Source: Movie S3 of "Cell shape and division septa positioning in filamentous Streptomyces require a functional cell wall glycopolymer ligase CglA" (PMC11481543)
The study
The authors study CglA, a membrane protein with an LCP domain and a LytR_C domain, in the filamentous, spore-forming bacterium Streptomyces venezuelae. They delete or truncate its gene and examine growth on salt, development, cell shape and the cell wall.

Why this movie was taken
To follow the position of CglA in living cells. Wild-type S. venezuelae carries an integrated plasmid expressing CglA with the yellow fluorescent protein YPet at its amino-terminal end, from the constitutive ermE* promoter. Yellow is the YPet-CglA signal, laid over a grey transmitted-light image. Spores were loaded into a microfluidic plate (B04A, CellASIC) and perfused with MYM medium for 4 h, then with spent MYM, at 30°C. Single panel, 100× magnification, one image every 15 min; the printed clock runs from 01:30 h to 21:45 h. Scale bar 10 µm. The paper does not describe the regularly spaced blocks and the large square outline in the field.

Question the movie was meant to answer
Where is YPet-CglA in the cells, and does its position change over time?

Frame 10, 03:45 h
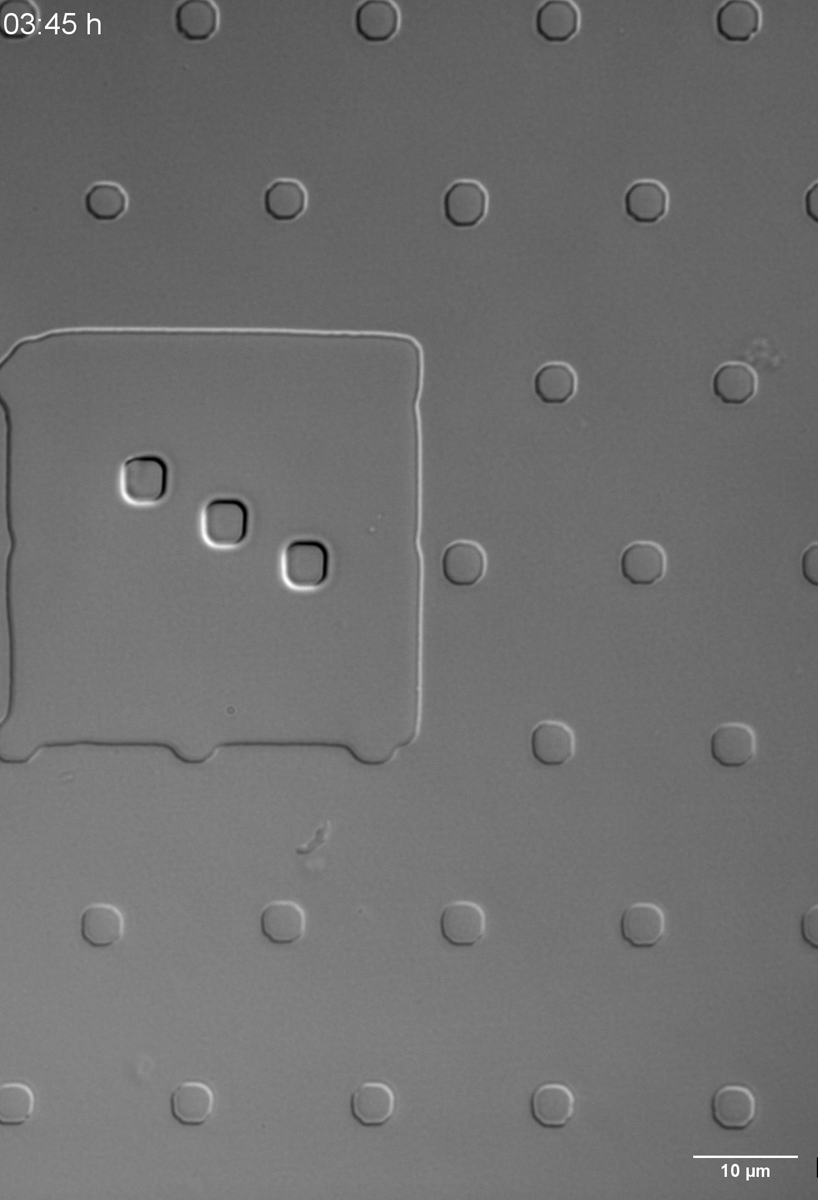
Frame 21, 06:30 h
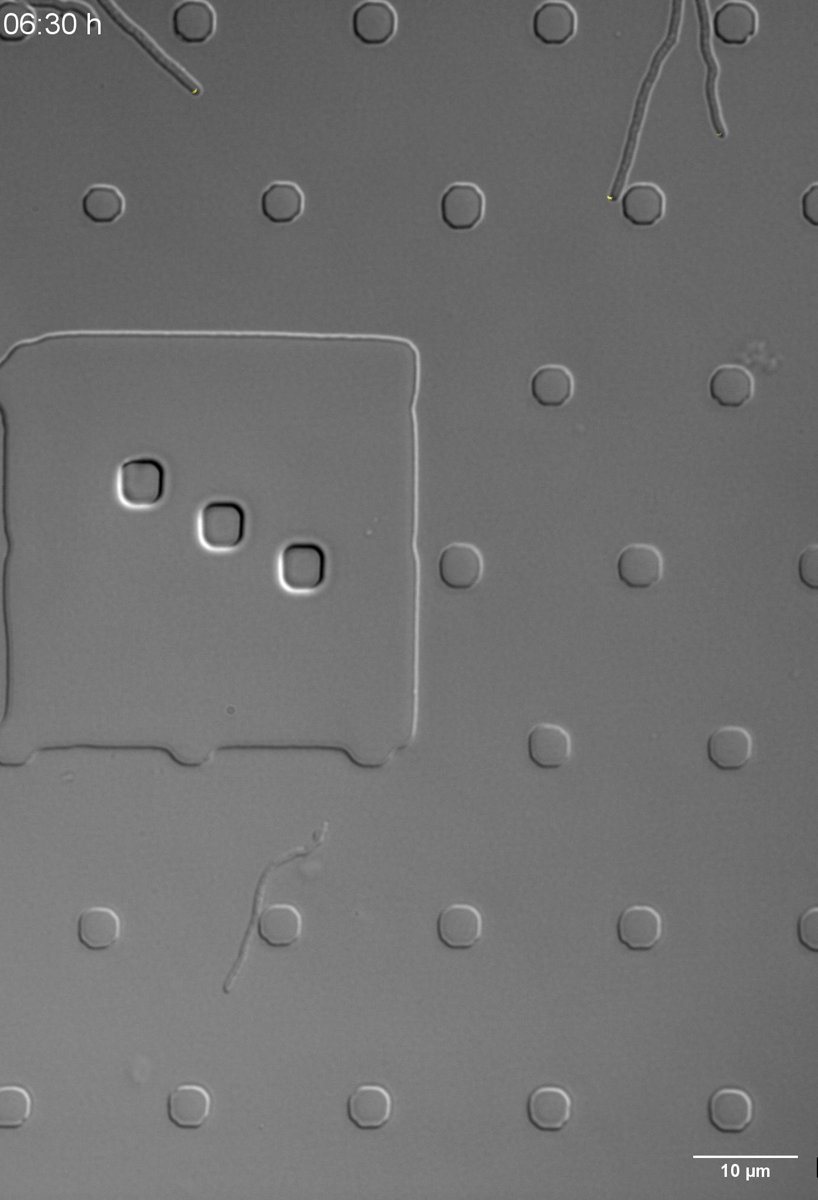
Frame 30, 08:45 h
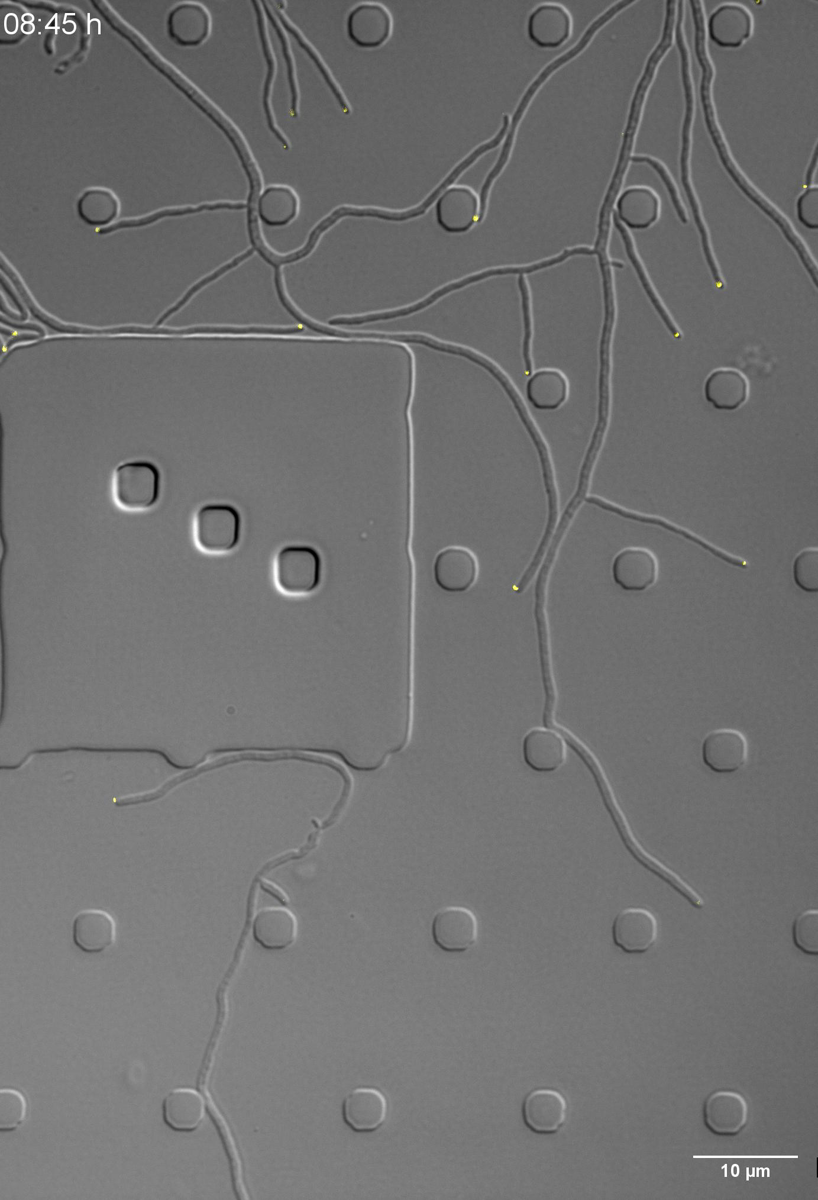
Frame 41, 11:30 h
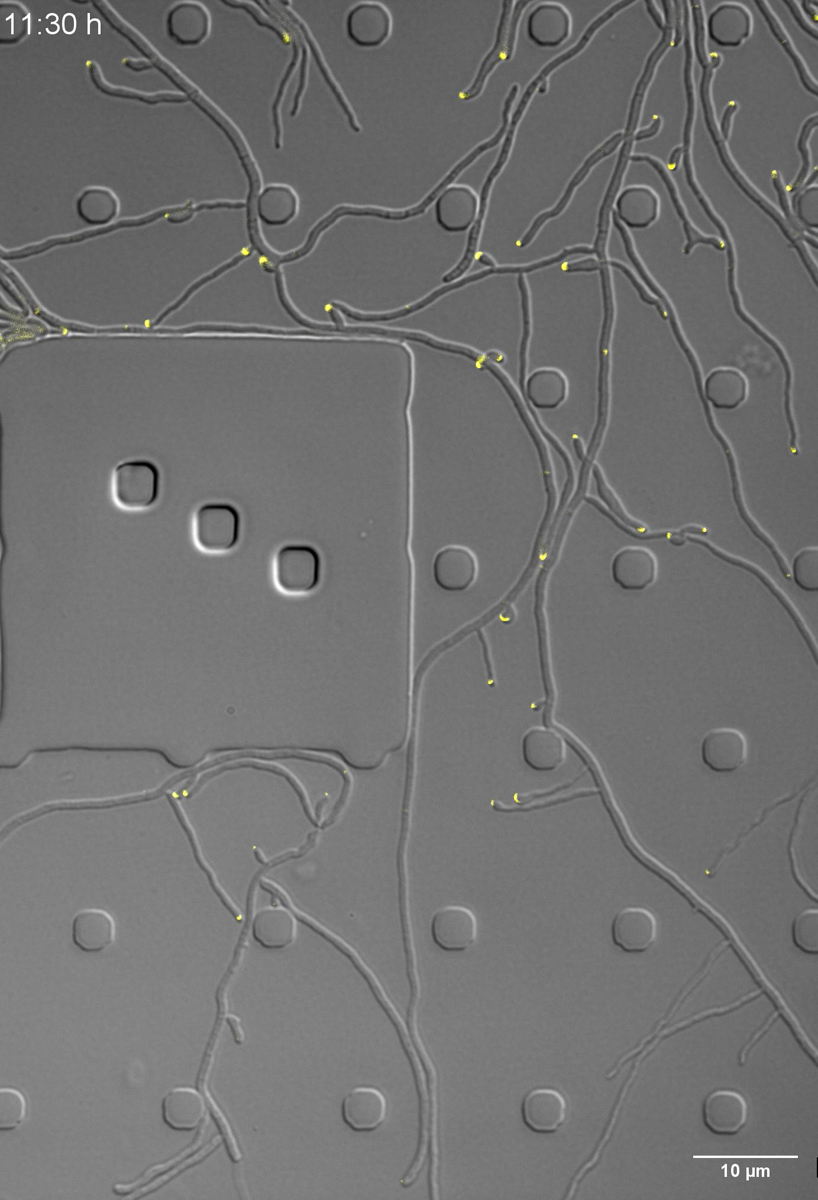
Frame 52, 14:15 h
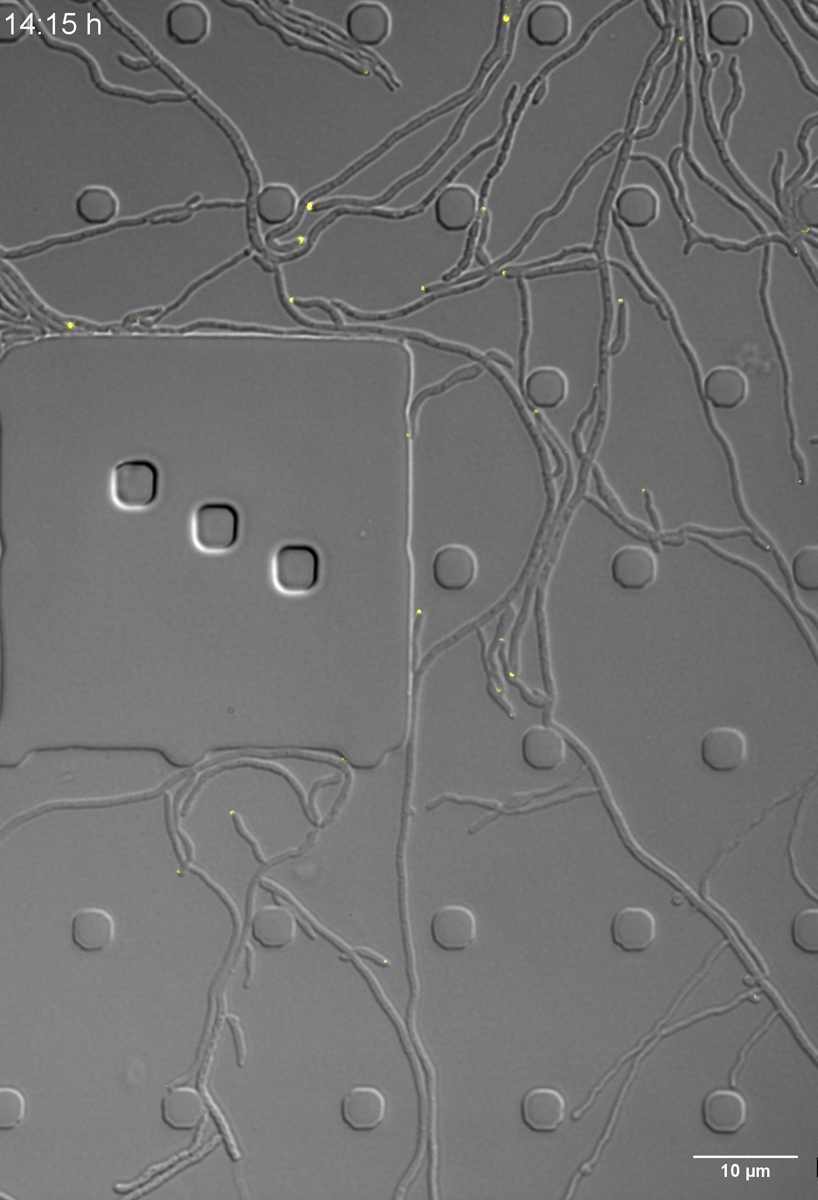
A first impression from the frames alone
A contact-stalled tip loses its YPet-CglA focus, shows diffuse lateral signal, then regains a large focus and forks. Seen: the branch carries a tip focus at 07:45 h, stops beside the other hypha and loses the focus by 08:15 h. At 09:30-10:00 h patchy signal lies along its lateral wall and near the contact. By 10:45 h this is mostly replaced by one broad bright focus at the stalled end, and by 11:15-11:30 h the end has forked into hooked outgrowths. Inference: a blocked polar complex may disperse its CglA into the lateral membrane and later re-nucleate, instead of only losing or keeping it. The notes record the pieces separately; the ordered cycle of stall, dispersal, re-condensation and forking, with a dormant period of about 2 h, is not described by the background. Alternative: the neighbouring hypha supplies the diffuse signal, or focus changes hide a persistent cluster.

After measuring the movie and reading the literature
Stalled tip's new glow is a neighbour's branch
In this one contact, a bacterial filament that stopped growing lost its bright tip protein and later glowed faintly along its end segment, but the large bright spot and "fork" that followed belong to a new side branch of the neighbouring filament pushing up beneath it.

What cannot be tested comes first: this is a thresholded overlay in one plane without a growth marker, so neither complete loss of CglA nor movement of label from tip to wall can be shown. The full proposed cycle was seen in 0 of 3 stalled tips followed.

Streptomyces filaments grow at their tips, where YPet-CglA forms a bright spot. The first reader saw a branch stop beside another filament, lose its spot, glow along its side, regain a large spot and fork.

The first half holds for this branch. It advances with a weak spot until 08:00 h, stops by 08:15 h and shows no displayed label for four frames. From 09:15 h faint label rises to a maximum at about 10:00-10:15 h. It lies in the stalled branch, is strongest near the tip and ends at a cross-band, probably a septum. It appears before any spot at the contact.

The second half is mistaken identity, in this 1 of 1 event. The large spot appears at 10:00 h below the line separating the filaments, inside the neighbour. It brightens, then moves upward at the head of a stub rooted on the neighbour, lifting and bending the old tip into the outline of a fork. The old tip does not regrow in the views to the end. This is an ordinary lateral branch with CglA arriving first, as the paper reports.

Some measurements go against a clean split. The stalled tip briefly holds its own small cluster at 10:00-10:15 h, brighter than before the stall, then loses it; at 10:15-10:45 h the glow overlaps both filaments. The displayed diffuse total is about six times the earlier tip signal, which suggests accumulation, but displayed yellow also rose field-wide. Contact is not shown to be the trigger: three tips without visible contact also stop and lose displayed label, one with faint specks along it.

A weaker version survives at one other tip, which shows no displayed spot from 08:45 to 09:30 h, regains one, spreads it to an arc, splits it and truly forks, without a displayed dispersed phase. A further tip regains a spot and buds, but ownership is uncertain.

Fig. 4 shows this field, with the contact spot, stub and third tip's fork unmarked. Rebuilt polarity after arrest is known from osmotic shock, and focus-before-branch from DivIVA. The claimed cycle should not be carried forward; the forked third tip is a modest lead from a single case.

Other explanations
R1 First reader's cycle (dispersal, re-formation of the large focus at the same tip, fork): against, focus birth in the neighbour, stub rooted there, no regrowth of the old tip. For: the transient small cluster in the old tip at frames 35-36. About 5%.
R2 Diffuse signal belongs to the neighbour: against, it fills the upper hypha's outline to a cross-band with a gap from the lower signal. About 5%. A second dispersed signal, in the hypha along the square's edge, is separate.
R3 A sub-threshold cluster persisted at frames 28-31: this was one of the faintest foci, so possible (about 35%); other foci stayed visible, so not a general focus loss. It does not rescue the fork.
R4 Autoscaling or haze: 0.2-1.0% of the field lit against up to 67% inside; adjacent segment 0.00. About 3% as full cause.
R5 Contact is the trigger: not established. Three tips with no visible contact also stop and lose displayed signal, one of them (the middle one) with faint dispersed specks at frames 34-36; another tip loses displayed signal while still advancing (frame 27).

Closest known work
Nearest: PMC11481543 (source, opened): same loss at stopped tips and same focus at branch sites. Left as new: dispersed label in a stalled compartment (undescribed) and re-focus with forking at one stalled tip (visible in Fig. 4, undescribed).
PMC10117811 (review, opened at passages): after osmotic upshift Streptomyces stops for 2-3 h and restarts from lateral branches, DivIVA persisting at the old tip; after downshift existing tips restart after 30 min; active AfsK dismantles the apical polarisome. Same: arrest then rebuilt polarity. Differs: chemical stress, DivIVA.
PMC3297577 (opened at passages): 42 of 52 DivIVA branch foci arise by splitting at extending tips, focus before branch. Differs: DivIVA, S. coelicolor, no stalled tips.
PMC6613077 and PMC4371639 (search result only): fungal tips at obstacles; different machinery.

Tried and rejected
Global display change or haze as full cause of the diffuse signal (rejected). Halo of the contact focus (rejected). Duplicate frames (none). Drift (registered). Fixed-box sums were not used to judge regain after frame 35 because the neighbour's focus enters; object tracking was used. The frame 29 object in the third tip's window (3121 at 703, 241) is a passing neighbour tip and was not counted. FtsZ movies: no CglA label. The identifier tried for the AfsK paper was unavailable. Not run: a census of every stalled tip, and any test of label conservation.

